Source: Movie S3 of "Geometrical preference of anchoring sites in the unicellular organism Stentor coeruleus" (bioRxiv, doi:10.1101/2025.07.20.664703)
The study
The authors place single S. coeruleus cells in small, quasi-2D agarose chambers of different shapes, filled with medium and sealed with a coverslip, and record how the cells swim and where they attach. This ciliate can swim or anchor to a surface by a holdfast at its posterior end; a band of cilia at its anterior end (membranellar band) provides most of the propulsion.

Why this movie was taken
It is one of a pair of example recordings (with Movie S2) used to compare the movement of swimming cells at different behavioural stages. One untreated cell from a culture of river-collected cells is filmed in brightfield under dim, red-filtered light; there is no fluorescent marker. The solid black line is an overlay marking the chamber boundary, including rod-like structures protruding from the outer edge. Single panel; the printed clock runs from 0 to 60 s, and 241 frames fit the stated 4 frames per second. Playback is 4× speed. Scale bar 1 mm.

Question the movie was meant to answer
How does the cell move through the chamber during this minute, and what is its body shape and orientation as it does so?

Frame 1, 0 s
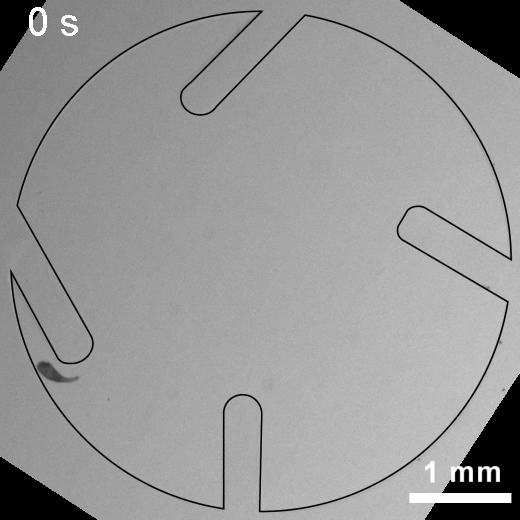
Stentor coeruleus is one large cell whose two ends do different jobs. Its broad anterior carries the membranellar band, whose beating cilia propel it when it swims and draw in food when it is anchored. Its tapered posterior ends in the holdfast. From other work, rows of body cilia also help it swim, and cortical fibres set its length: myonemes shorten it abruptly, and microtubule bundles help it re-extend. Before it anchors, the cell must bring its posterior end to a surface, so body shape and orientation while swimming could affect where it settles. The chamber, about 5 mm across, offers open water, a curved outer wall, and narrow corners where rods meet that wall. The movie tests how the cell uses these spaces.

The cell is now partly extended, about 0.4–0.5 mm long, neither a contracted ball nor a fully stretched trumpet. Its broad, presumably anterior end lies against the outer wall at the entrance to the wedge beside a rod, while its thin, bent posterior points into the open chamber. The tail tip touches no side wall, so nothing suggests anchoring there, though attachment to the floor or coverslip cannot be excluded. It is probably swimming, but one frame cannot show its direction; the individual cilia are not resolved.

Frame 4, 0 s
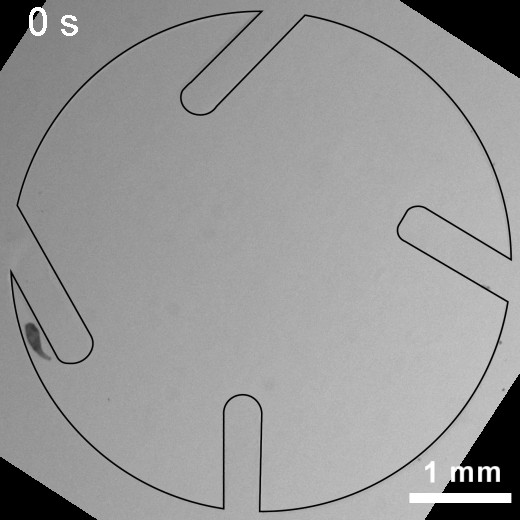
The cell is swimming forward, anterior first, into the narrowing wedge between rod and outer wall. Its tail tip travels with the body, so the holdfast is not anchored. In about 0.75 s the cell moves nearly 0.4 mm, roughly one body length, at about 0.5 mm/s. That confirms that the broad end leads, as expected if the membranellar band is pulling, though its beating cannot be seen.

The body first swings by about 30°, bringing its long axis closer to parallel with the wall. It then advances with little further turning and slows modestly. Contact or hydrodynamic interaction with the wall could redirect the cell; active ciliary steering is also possible, and this short run cannot separate them. Nearby surfaces may add drag and cause the slowing.

The cell stays tapered and its tail stays bent, with no abrupt shortening, so there is no sign of a myoneme contraction. It has entered the corner head first, leaving the holdfast end toward the opening.

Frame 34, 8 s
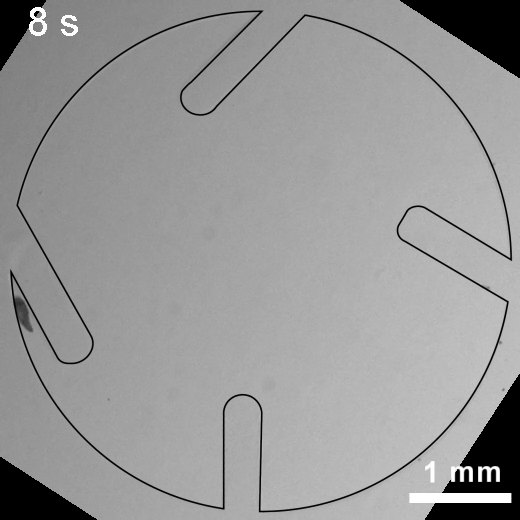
The cell has swum head first until the wedge is about as narrow as its body, and it now lingers there instead of swimming on. It covers about 0.3 mm, mostly in the first 2 s, and then makes almost no net progress. Between about 3 and 6 s it slips back by nearly 0.1 mm, then moves forward again. By 8 s it lies more nearly along the outer wall, about 10° further round than at 6 s.

The membranellar band is probably still beating, with the walls blocking further advance. The small retreat could be brief ciliary reversal, weaker thrust or rebound from the walls; these frames cannot separate them.

The body shortens as it slips back, from about 0.44 to 0.36 mm by 6 s, and lengthens again to about 0.40 mm as it moves forward. The thin, bent tail becomes shorter and blunter. This could be mild, partly reversible shortening of the posterior, though tilt or rolling could also foreshorten the tail; it is not a full contraction into a ball. The posterior shifts with the body and still faces the opening, so lingering here does not by itself mean holdfast attachment.

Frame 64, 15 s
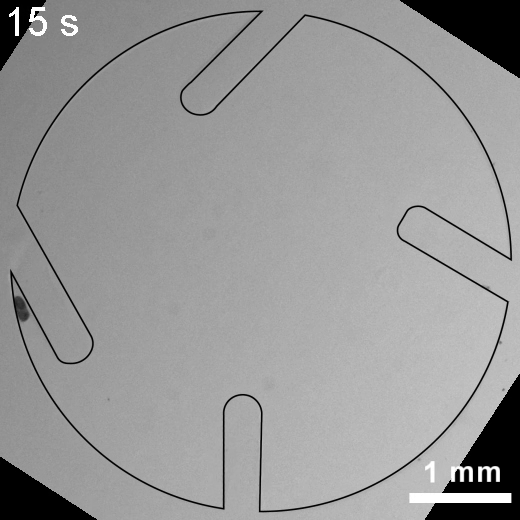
The cell stays in the narrow end of the wedge, shortens, and by 15 s appears to be doubling back on itself or tipping end over end. Its front edges slightly deeper by about 9 s. The posterior is then drawn up toward it, and body length falls from about 0.40 mm near 10 s to about 0.24 mm at 15 s, rising slightly again at the end.

From about 14 s the end facing the opening becomes broader than the end in the corner, the reverse of the earlier arrangement, and it darkens sharply near 15 s. The body then splits into two dark lobes. Darkening with little widening suggests that more of the cell is stacked in the light path, as when it folds or stands up between floor and coverslip. Some true shortening may be mixed in; it is in any case far slower than the abrupt myoneme twitch of Stentor.

The body axis rocks by only about 10° in the plane, which would miss an out-of-plane turn, so the two ends may already be changing places. The posterior keeps shifting and gives no evidence of holdfast attachment.

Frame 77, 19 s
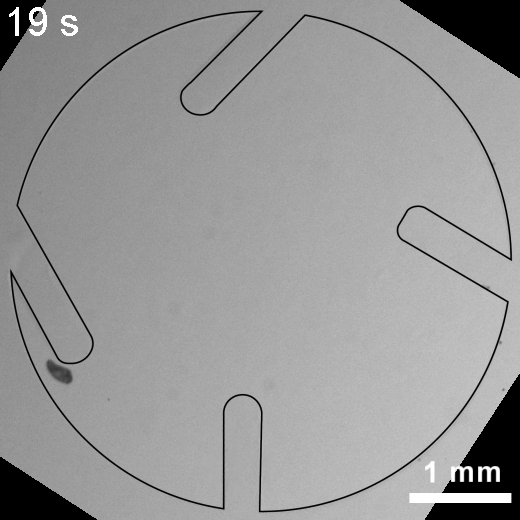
The cell now leaves the wedge without anchoring, and it leaves anterior first. By about 17 s the broad, dark, obliquely cut end faces the opening and the narrower end lies in the corner, the reverse of its entry. With the rounding, darkening and two lobes just before, this strongly favours an end-for-end turn within the wedge over backing out by ciliary reversal, although the fold or tip that produced it is not resolved.

The cell drifts outward slowly, then accelerates to about 0.4 mm/s and clears the rod tip, covering about 0.7 mm. Past the rod's end the body axis swings by about 30°, bending around the tip.

The two-lobed outline smooths out into a body about 0.33 mm long. The cell is now about as dark in total as at the start, so it probably lies flat again, and its rear is thicker than the tail was. The loss of length from about 0.44 mm is therefore probably real partial contraction, with the tail drawn in.

Turning put the posterior into the dead end. In earlier work, cells anchored beside such structures have their anterior facing away from the dead end (PMC9663998). This cell had that orientation but swam off.

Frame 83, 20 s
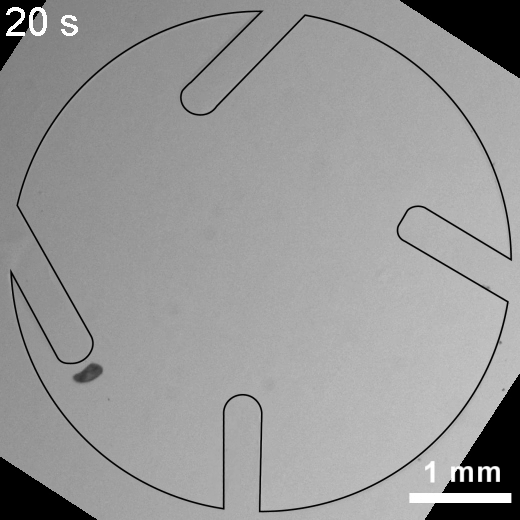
The cell is swimming around the rounded rod tip in a smooth, tight turn. Over about 1.5 s, its body axis rotates fairly steadily by roughly 65° and its path bends with it, so the leading end now points toward the rod's far side and the open chamber. It covers about 0.3 mm at about 0.2 mm/s, roughly half its speed on leaving the wedge.

The broader end leads and the narrower end trails, as expected for forward swimming after the turn inside the wedge. The body stays about 0.32 mm long and bean-shaped, and its hollow side faces the rod throughout, so the cell shows no roll about its long axis here. A lopsided swimmer that does not roll would keep veering to one side. The fixed curvature, a membranellar band tilted toward the rod, uneven ciliary thrust, or hydrodynamic interaction with the nearby rod could each bend the path. The cell neither stops nor jerks backward, so this is unlike the abrupt ciliary-reversal avoidance response described in ciliates. The tail travels too, showing no anchoring.

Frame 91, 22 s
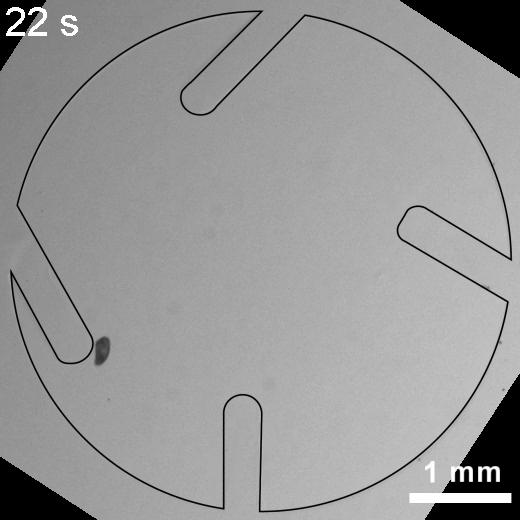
The cell keeps turning around the rod tip without leaving it, its broader end still leading into the space along the rod's far side. Over about 2 s its axis rotates another 50° or so, bringing the total turn around the rod's end to roughly 115°. For the first second it mostly pivots, advancing under 0.1 mm; then it speeds up to about 0.2 mm/s while still rotating, covering about 0.25 mm overall.

Its centre stays about 0.3 mm from the centre of the rounded tip, so its path follows the rod's curve closely. The leading end now looks obliquely cut, sloping toward the rod. If that slope is the oral face, the membranellar band would drive the front toward the surface and keep it turning around the tip. Steric or near-wall hydrodynamic guidance and active ciliary steering remain possible.

The body stays about 0.32 mm long, with its flatter side toward the rod and no extended tail. It is probably swimming in a partly contracted state, with no further shortening. The narrower rear moves too, so this close passage shows no holdfast anchoring.

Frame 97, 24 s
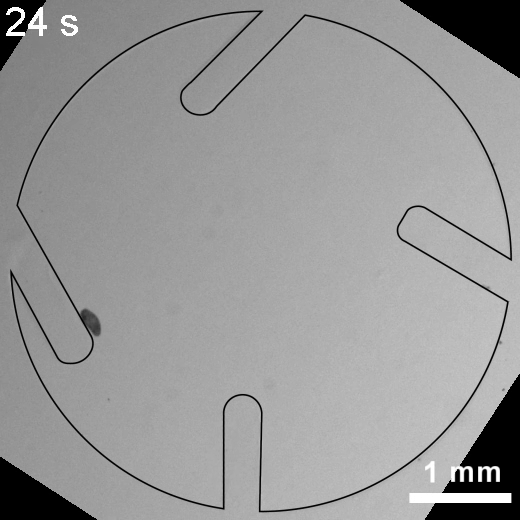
The cell completes its turn around the rod tip and starts along the rod's straight far side, leading end first. Its axis rotates another 45°, making roughly 160° in total, and the turning stops once the leading end meets the agarose and the body lies nearly parallel to the rod, its front still angled slightly into it. That is what a swimmer with a steady bias toward the surface would do: it turns around a convex edge until contact holds it. Alignment by near-wall flow or active ciliary steering would look similar.

It covers about 0.3 mm in 1.5 s, slowing from roughly 0.25 to 0.15 mm/s midway through the turn and then recovering, so propulsion continues. The obliquely cut front and the hollow flank still face the rod, so the cell has not rolled.

The body remains a blunt, bean-like oval about 0.32 mm long, with no extended tail or abrupt contraction. The trailing end, presumably posterior, moves with it, so lying alongside the surface is not yet holdfast attachment.

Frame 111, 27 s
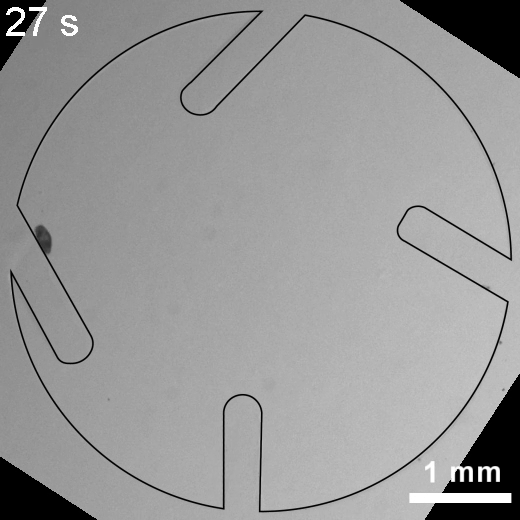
The cell resumes swimming along the rod after a brief pause. For a little over 1 s it barely advances, its leading end against the agarose. It then accelerates to about 0.5 mm/s, similar to its early speed, and covers about 0.9 mm in all. Ciliary thrust probably weakened or was blocked by contact and then recovered. The prompt departure gives no sign of lasting holdfast attachment.

As it goes, the body axis tilts back about 10–15°, opposite to the turn around the tip, so the blunt leading end points slightly off the rod while the rear stays near it. The path still follows the straight face, with the hollow flank and a dark patch at the front, probably the oral region, on the rod side. A straight path rules out a bias that turns the cell freely, but a bias toward the wall, checked by contact, would slide it along like this. Near-wall flow or uneven ciliary thrust could contribute.

The body remains a compact oval just over 0.3 mm long, so speed does not require an extended trumpet. The cell is now nearing the wide corner where rod meets outer wall.

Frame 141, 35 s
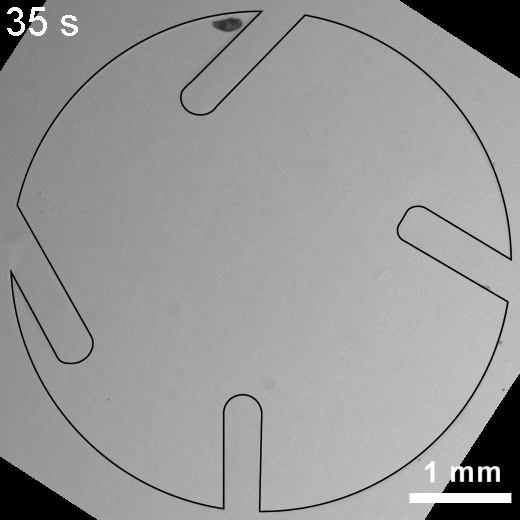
The cell rounds the wide corner after only a brief check and follows the curved outer wall into the next narrow wedge. Near 28 s, as its front reaches the corner, it almost stops for about half a second; it then moves at about 0.15–0.25 mm/s while turning and speeds up to 0.5–0.65 mm/s along the wall, covering about 3.3 mm in all. The corner probably blocked its thrust until it aligned with the outer wall.

Its axis rotates by over 100° in the opposite sense to the turn around the rod tip, always keeping the wall on the same side. Turns in both senses exclude a fixed turning rate acting alone. They fit a steady bias toward the wall: the cell curls around a convex tip, while a concave wall forces it the other way. The body shows a possible source for this bias, since its hollow flank stays on the wall side all the way, with no sign of the rolling of a spiral swimmer. Hydrodynamic attraction or active steering could add to it.

The blunt end keeps leading and the narrower, presumably posterior, end trails close to the wall. The body is still compact, about 0.33 mm long. The holdfast end glides along without stopping for long, so no anchoring is evident. By 35 s the cell lies head-in near another narrow corner.

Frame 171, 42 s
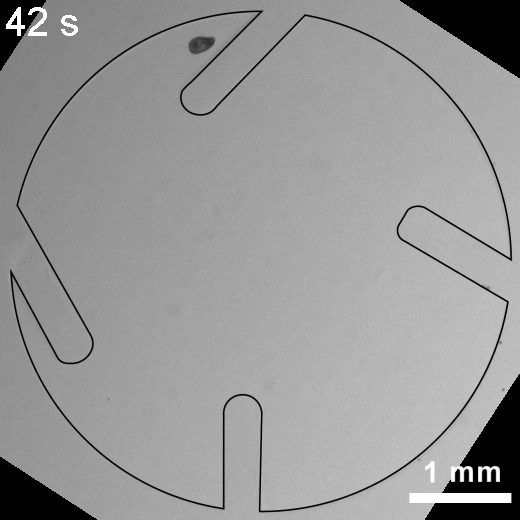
The cell repeats its behaviour from the first wedge: it swims in, appears to shorten in the narrow end, then leaves without anchoring, this time after about 5 s instead of 15 s. It advances only about 0.1 mm further before the walls probably block it, then makes almost no net progress from 36 to 38 s. Within about 2 s its outline rounds up from 0.34 to about 0.22 mm long and darkens, yet stays about 0.16 mm wide. A contracting cell of constant volume should widen, so tipping out of the plane or folding probably accounts for most of this.

It edges outward until 41 s, flattening and lengthening to 0.3 mm, and then moves out at about 0.25–0.35 mm/s. The broad end now faces the opening and leads, while the narrower end trails toward the corner, the reverse of its orientation on entry. This favours an end-for-end turn during the tipped phase followed by forward swimming, over backing out by ciliary reversal, although the turn itself is not resolved. The emerging body is slightly shorter and broader than before, which suggests some real contraction too. The cell leaves between rod and wall, touching neither side wall.

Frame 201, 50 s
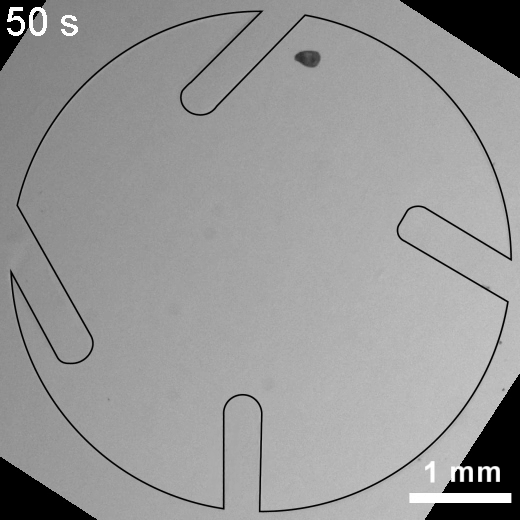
The cell swims around a second rod tip much as it did the first, then moves off into the next open bay without anchoring. It covers about 2.2 mm, slowing from about 0.3 to 0.15 mm/s as its flank meets the tip, then recovering to nearly 0.5 mm/s along the far side. Its axis turns about 170–190° around the tip, in the same sense as before and with agarose again on the same side. This repeat supports surface guidance, though a bias in ciliary steering could contribute.

The axis then swings back 35–40°, away from the rod, and the cell cuts across the wide corner before reaching either wall there. Contact with the outer wall therefore cannot explain this departure; ciliary steering or release from the rod's near-wall flow probably can.

The body stays a compact pear about 0.25 mm long. Its broad end clearly leads and its narrow posterior trails throughout, strengthening the case for forward swimming out of the wedge.

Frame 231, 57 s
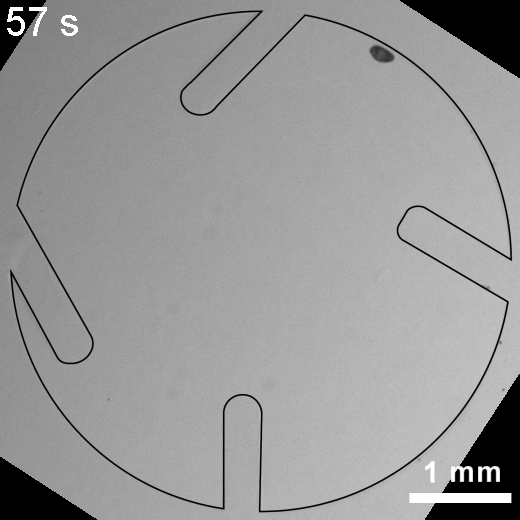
The cell swims to the outer wall, follows it, then turns end for end on the open curve and heads back the way it came. It first covers about 1.2 mm at 0.15–0.4 mm/s, broad end leading, swinging into line with the wall. Between about 54 and 55 s it makes almost no net progress, and near 55 s its outline becomes round, less than 0.2 mm across. By 56 s it is elongated again with its ends exchanged: the broad end leads back and the narrow posterior trails, speeding up to about 0.25 mm/s.

Sustained ciliary reversal would have sent it back tail first, so this is a real turn and needs no wedge. A brief reversal could have started it. The round outline is no wider than the body was before and is clearly darker, which favours tipping end-on over contraction, though some shortening remains possible.

The wall is now on the opposite hand relative to the swimming direction. This does not show that either flank will do: a cell that tips end over end keeps the same flank toward the wall, and the hollow side of its outline again faces the wall afterwards.

The holdfast end moves off too, so this pause was not lasting attachment.

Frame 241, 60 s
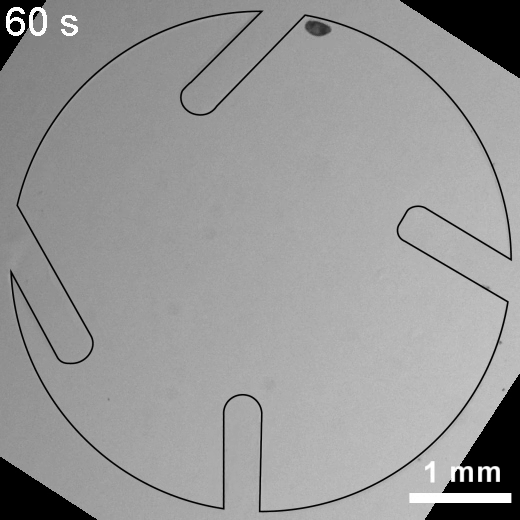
The cell ends the minute still swimming, retracing the outer wall toward the wide corner it had bypassed. It covers about 0.7 mm at roughly 0.3 mm/s, somewhat unevenly, so ciliary thrust has recovered after the end-for-end turn. Its broad anterior leads and its narrow posterior trails. The body axis turns about 15°, matching the wall's curve, while the cell's centre stays about 0.1 mm from the wall. It tracks this closely with its flatter flank still toward the agarose, as before the turn. That fits guidance by contact or near-wall flow acting on a lopsided swimmer, although ciliary steering could contribute.

The body stays a compact pear a little under 0.3 mm long, close to its length since leaving the second wedge and well short of its 0.45 mm at the start. It is probably partly contracted, with the tail drawn in, because its rear is thicker than at the start. Over the minute the cell explored walls, rod tips and two narrow wedges without lasting attachment. Wedges delayed it but did not make it settle; why it did not anchor cannot be told from this recording.

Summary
Stentor coeruleus swims by ciliary thrust, chiefly from its anterior membranellar band, and settles by its posterior holdfast. During this minute the cell followed the chamber's boundary for about 12 mm without lasting attachment. It entered the first wedge head first, partly extended at about 0.45 mm, and lingered there. By 15 s it had rounded up to about 0.24 mm, and it then left broad end first, so it had probably turned end for end inside. It rounded the rod tip by 24 s and followed the rod, wide corner and outer wall into a second wedge by 35 s. There it rounded up and again came out broad end first by 42 s. It rounded a second rod tip, crossed open water by 50 s, turned end for end on the outer wall near 55 s, and swam back to the wide corner by 60 s. Its body stayed short and lopsided, with the same hollow or flatter side toward the wall, which probably helps hold it there. Cilia were not resolved, so near-wall flow and active steering remain possible.

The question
The movie answers this largely. The cell is a wall follower: its centre lies about 0.1 mm from a boundary for most of the minute, at about 0.15–0.6 mm/s when moving, with its long axis near parallel to the surface (24 s, 60 s) and its broad anterior leading. It pauses in both wedges and during the turn on the open wall. It begins as a tapered, tailed cell (0 s) and then swims as a compact bean or pear about 0.27–0.34 mm long (24, 42, 60 s). The front looks obliquely cut and faces the rod at 22–24 s, matching the tilted oral apparatus the authors describe. The companion cell in Movie S2 is the useful contrast. It is a long cone of about 0.53 mm, swims at a median 0.73 mm/s, covers about 32 mm in the same time and repeatedly crosses open water, and its curvature flips from side to side as expected of a rolling, spiral swimmer. The detailed route of each end-for-end turn is unresolved, and one cell per stage cannot give a general rule.

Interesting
First, the cell hugged two convex rod tips, turning roughly 160–185° around each, where the wall could not simply push it round, yet turned the opposite way in the concave corner. A steady bias toward the wall, limited by contact, explains both. Its source is probably the tilted anterior on a body that does not roll; the authors report that a simulated asymmetric swimmer moves along a surface while a symmetric one reflects off. In other ciliates, cilia stalled against a wall also turn the nose toward it (PMC6284593). I am confident of the path, moderately so of the cause. Imaging flow and cilia, with rod tips of different radii, would help separate these.

Second, the cell lost its tail in the first wedge and never regained its starting length, while its rear became thicker. This fits lasting partial contraction, distinct from the brief, dark, rounded phases in the wedges, which mostly look like tipping or folding. Confidence is moderate. Side-view imaging with calcium imaging would test it.

Third, the cell exchanged its ends on the open wall within about 2 s, passing through a round, darker outline no wider than before. It probably tipped end-on, which would leave the same flank against the wall. The wedge turns may work the same way. High-speed two-axis imaging, with shallower chambers as a comparison, would show the route.

